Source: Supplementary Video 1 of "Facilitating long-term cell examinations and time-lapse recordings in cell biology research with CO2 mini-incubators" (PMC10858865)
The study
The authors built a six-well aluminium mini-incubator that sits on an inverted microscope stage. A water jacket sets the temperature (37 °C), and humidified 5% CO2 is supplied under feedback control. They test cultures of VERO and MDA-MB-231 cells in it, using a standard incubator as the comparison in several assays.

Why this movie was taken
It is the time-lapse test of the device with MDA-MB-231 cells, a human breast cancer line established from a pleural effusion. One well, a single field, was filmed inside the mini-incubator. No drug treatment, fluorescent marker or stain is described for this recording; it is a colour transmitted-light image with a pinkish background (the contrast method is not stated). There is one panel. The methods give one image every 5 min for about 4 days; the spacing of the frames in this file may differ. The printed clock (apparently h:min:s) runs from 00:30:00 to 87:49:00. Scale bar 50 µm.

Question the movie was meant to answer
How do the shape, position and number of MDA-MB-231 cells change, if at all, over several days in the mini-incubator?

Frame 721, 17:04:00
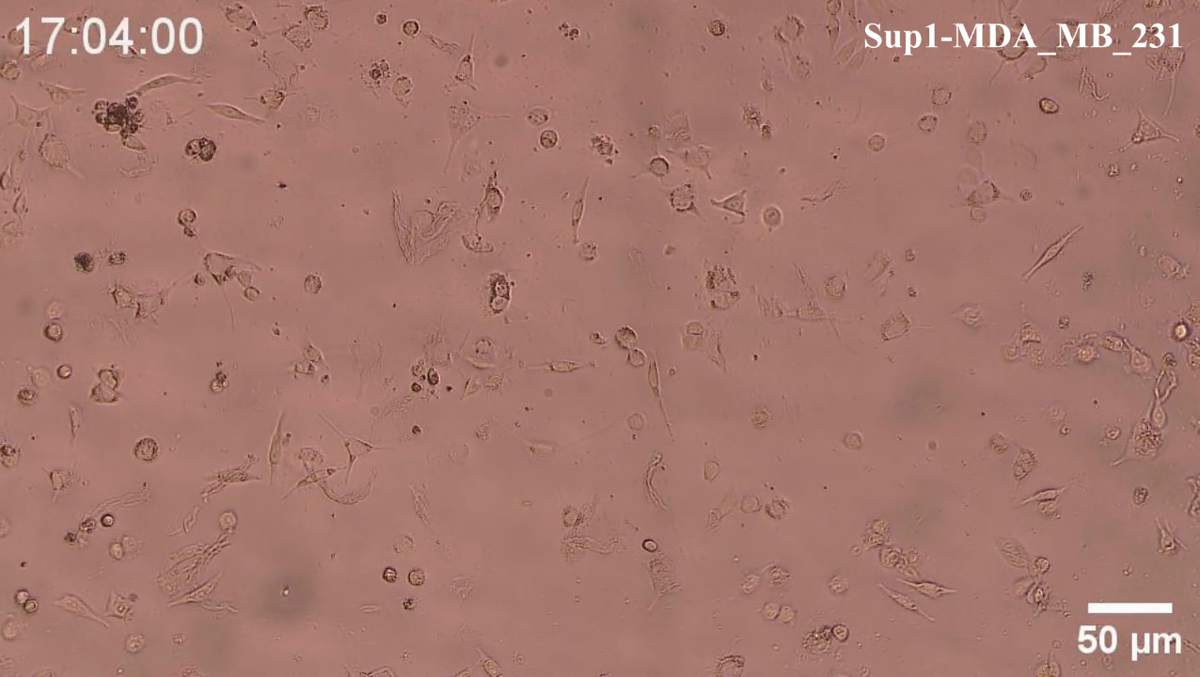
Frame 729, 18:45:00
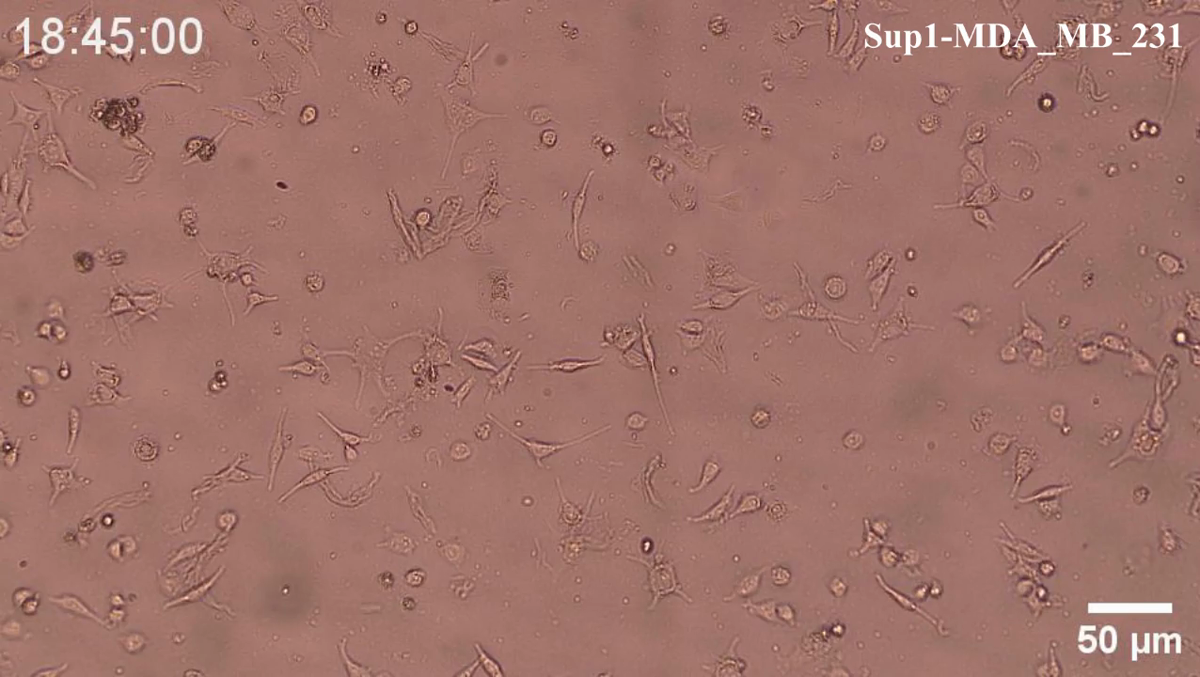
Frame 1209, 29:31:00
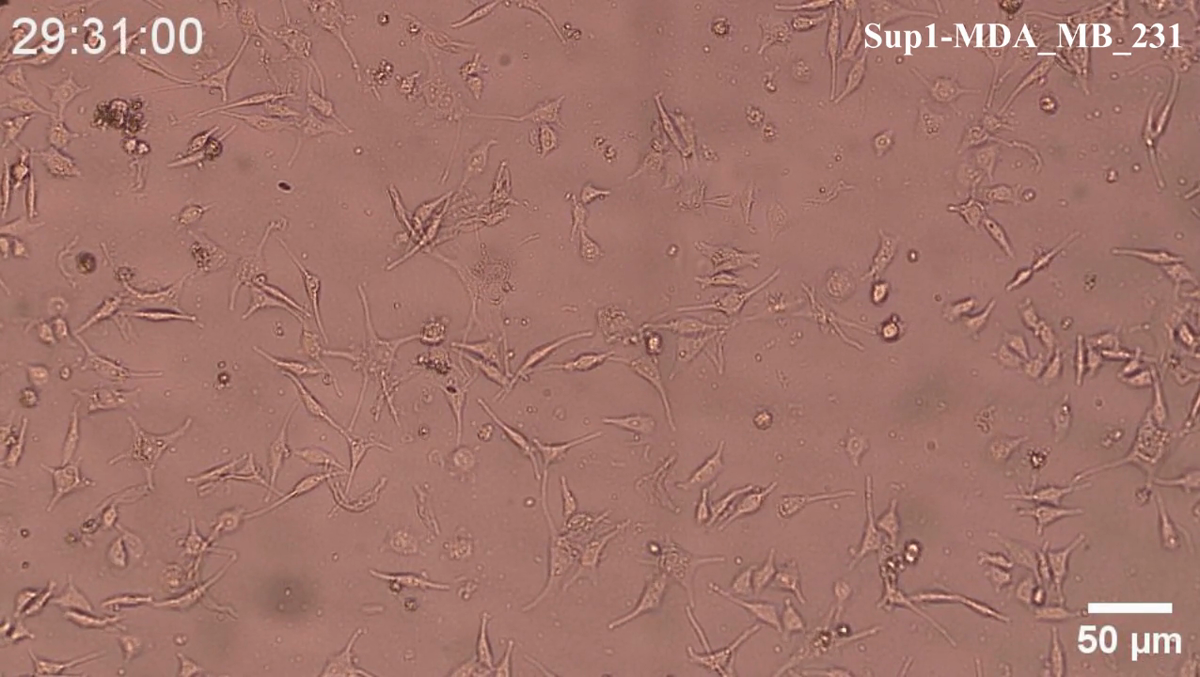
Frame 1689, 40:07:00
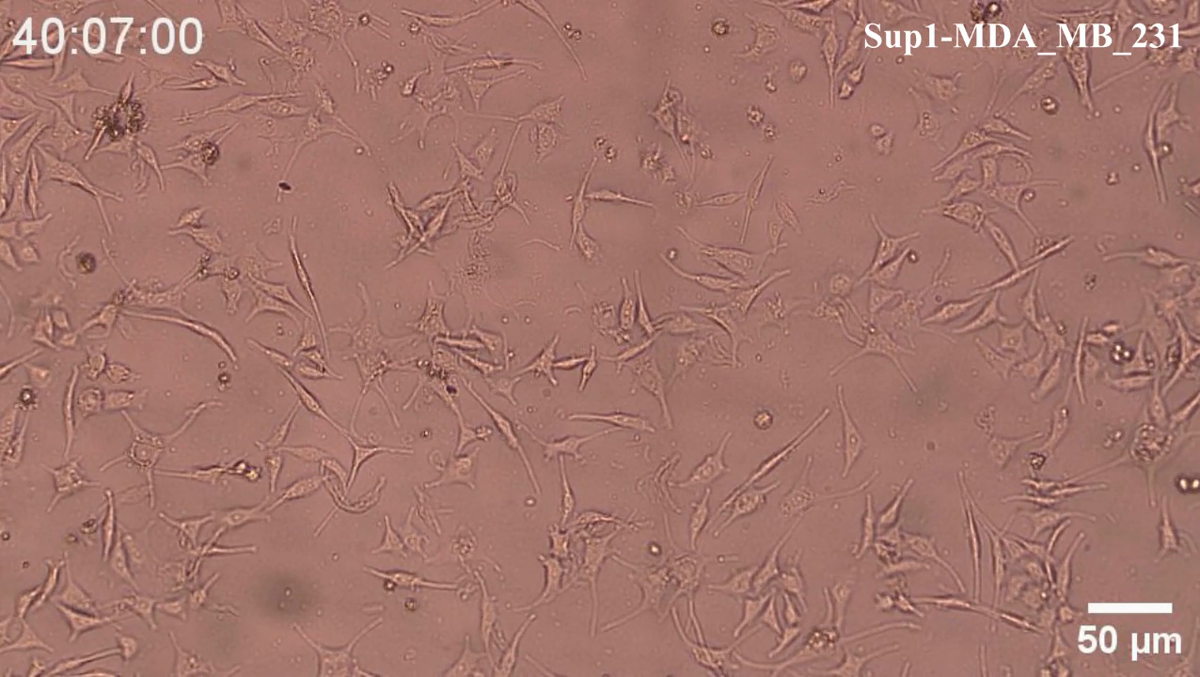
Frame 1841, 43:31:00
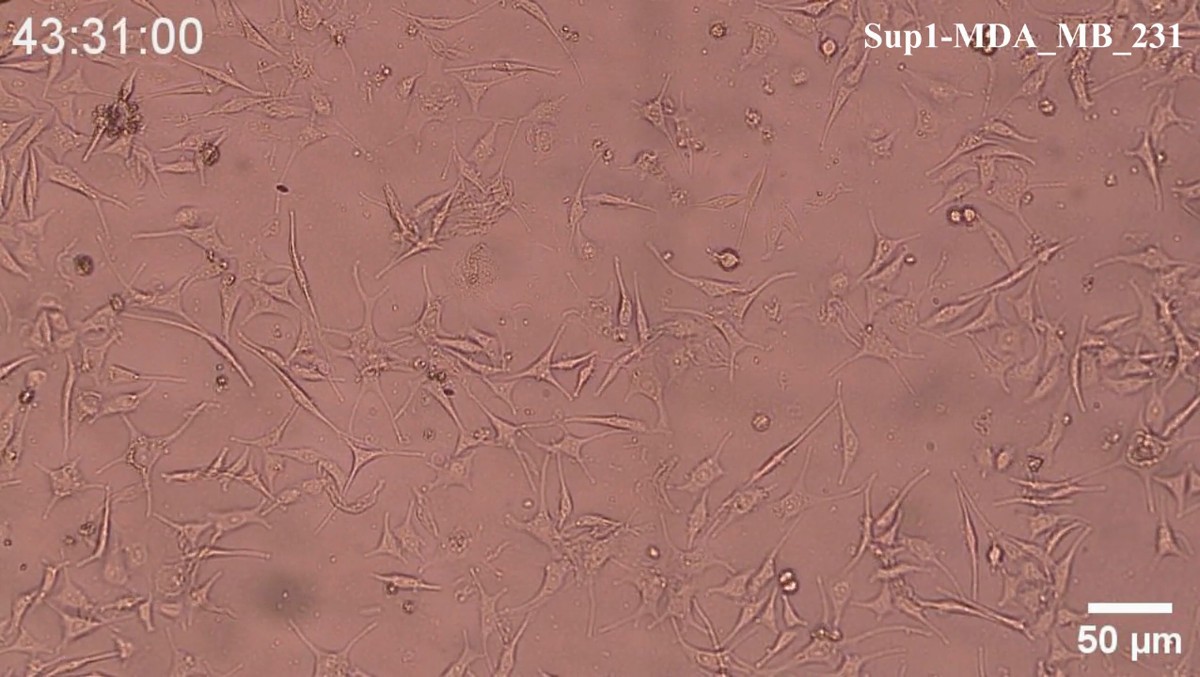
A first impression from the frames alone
Apparent three-generation lineage with shortening cycles (about 24 h, then about 17.5 and 20 h). Seen: the two-lobed cell is a pair by 14:44. A granular cell in the same place divides by 38:23. The two daughters then lie side by side, almost unmoved, at 39:01, 40:07, 43:31, 46:19, 48:39, 51:09 and 53:39. The left sister is a rounded pair at 55:59 while the other is still flat, and the right sister is a rounded pair at 58:27. On the printed clock, the sister cycles are about 17.5 and 20 h, after an interval of about 24 h. Known: this line is usually described as doubling more slowly, roughly a day or more. Inference: cells that have settled may cycle much faster than the population average, while slow or non-cycling neighbours set the average. The link between the first and second generations crosses the 17:04-18:45 gap and is less secure than the sister link.

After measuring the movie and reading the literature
One breast cancer cell's family, followed four generations
One cancer cell's descendants divided faster in one generation (about 24 down to 20 hours) but slower in the next, and only 4 of 16 mother-to-daughter comparisons in the film show shortening, so it does not show a lasting speed-up or that settled cells divide faster.

What could not be tested comes first: motility per cell, population growth and true image times were not measured, so this report can describe cycle lengths but not their cause.

The lineage itself is real. The founder rounds up and splits near 14:20, and its two daughters sit unchanged across the recording gap. The lower daughter splits near 38:00, and its daughters stay side by side until they split at 55:59 and 58:27. The claimed intervals, about 24, 17.9 and 20.4 h, are confirmed. The overlooked upper branch behaves alike: 24.9 h, then 17.6 and 22.3 h. So in this family 4 of 4 third-generation cycles were shorter than their mothers'.

The next generation reverses this. Five of eight cells divided after 19.6-25.8 h, three were undivided at the end, and 8 of 8 took longer than their mothers. In a second family, two sisters both divided after 14.8 h, before the supposed speed-up, and 4 of 4 daughters took longer. In all, 4 of 16 mother-daughter links shorten. Across 23 completed cycles the range is 14.8-35.1 h.

Some measurements lean the other way. Cells born at 37-39 h averaged 19.0 h against 25.4 h for earlier-born cells, although not reliably (p=0.20). The tracked family's shifts were coordinated, which suggests shared inheritance or a culture-wide influence rather than independent chance. Sisters agreed less well than a correlation of 0.93 in eight pairs suggests: 6 of 12 informative pairs were within 2.5 h.

Being settled does not obviously mean being fast. By eye, this family stays in one cluster while its cycles shorten and lengthen, and other near-stationary cells took 31-35 h. Slow and undivided neighbours do exist; whether they set a population average was not measured.

The clock remains a caveat: Methods say 5 min per image, the stamps imply about 2 min, and figure 7 probably repeats the same clock. Comparisons within the movie are unaffected by a uniform error.

The source passages, figures 7 and 8 and the supplement report no lineages. The nearest study, PMC4049640, tracked this line with lineage trees, and PMC13624361 documents related sisters, differing generations and non-dividing cells in another triple-negative line. What is left is a small new case. One lead remains: two sisters each seem to split into three (2 of 5 fourth-generation divisions, 0 of 7 earlier), with neither base rate nor DNA label to test it.

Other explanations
Not exclusive of one another.
1) Culture-wide change: quickening after seeding, then slowing with crowding or used medium (about 35%). For: pooled 25.4 to 19.0 h; A shortens 4 of 4 then lengthens 8 of 8. Against: Q lengthens 4 of 4 between the same generations; p=0.20. Not tested: medium, temperature, density.
2) Finite observation favouring short cycles (contributes, about 60%). For: 4 followed cells never completed a cycle; PMC7018508 describes this bias. It cannot explain A's generation-3 dip, where 4 of 4 completed.
3) Settled cells intrinsically faster (about 10%). Against: A's own lengthening in place, slow near-stationary cells. Motility not measured.
4) Global clock scale error (about 10%). Methods say 5 min per image; stamps imply about 2 min and VERO advances 2 min per frame. Figure 7 times agree with the clock, but were probably read from it, so this is weak support. Ratios unaffected.
5) Mistaken identity: <5% for A generations 1-3, about 10% for A generation 4 in the crowded cluster, perhaps 15% for P, V and R.

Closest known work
All opened as passages, not read whole.
Nearest: PMC4049640: same line, stage-top incubator, 2-min images for 75 h, lineage trees. I saw no generation-by-generation cycle lengths in the passages returned.
Nearest in biology: PMC13624361: MDA-MB-468, 4,000 pedigrees. Same: sisters positively correlated, first and second generations differ systematically, some cells do not divide. Differs: line and scale.
PMC7018508: neuroblastoma; sisters similar, ancestral correlation fades, censoring bias, no trend with birth time.
PMC12271079: sister above mother-daughter correlation.
PMC13251996: annotated MDA-MB-231 lineages where this could be tested.
PMC8247099: 41.56 h doubling, but for a CD44high/CD24low subpopulation.
PMC12121739: extra centrosomes about 35% of the time in MDA-MB-231.
Left as new: only these particular intervals in one family, and possibly the paired three-way divisions.

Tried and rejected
Broken link across the 17:04-18:45 gap: rejected for A. Overlapping cells instead of divisions: rejected for A generations 1-3. Splice inside the key intervals: frame 1849 is a focus/illumination change with cells unmoved. Lasting shortening: rejected (12 of 16 links lengthen). My own first wording, 'most sisters agree closely', is withdrawn: 6 of 12 pairs are within 2.5 h. VERO lineage abandoned. Excluded as not securely followed: cell T's daughters, the right-hand group in a check, P's and S's next generation (including one S granddaughter splitting at about 64:45-65:09, about 24-25 h; other S granddaughters looked undivided at 67:29, over 26 h, which would also be longer than their mothers).

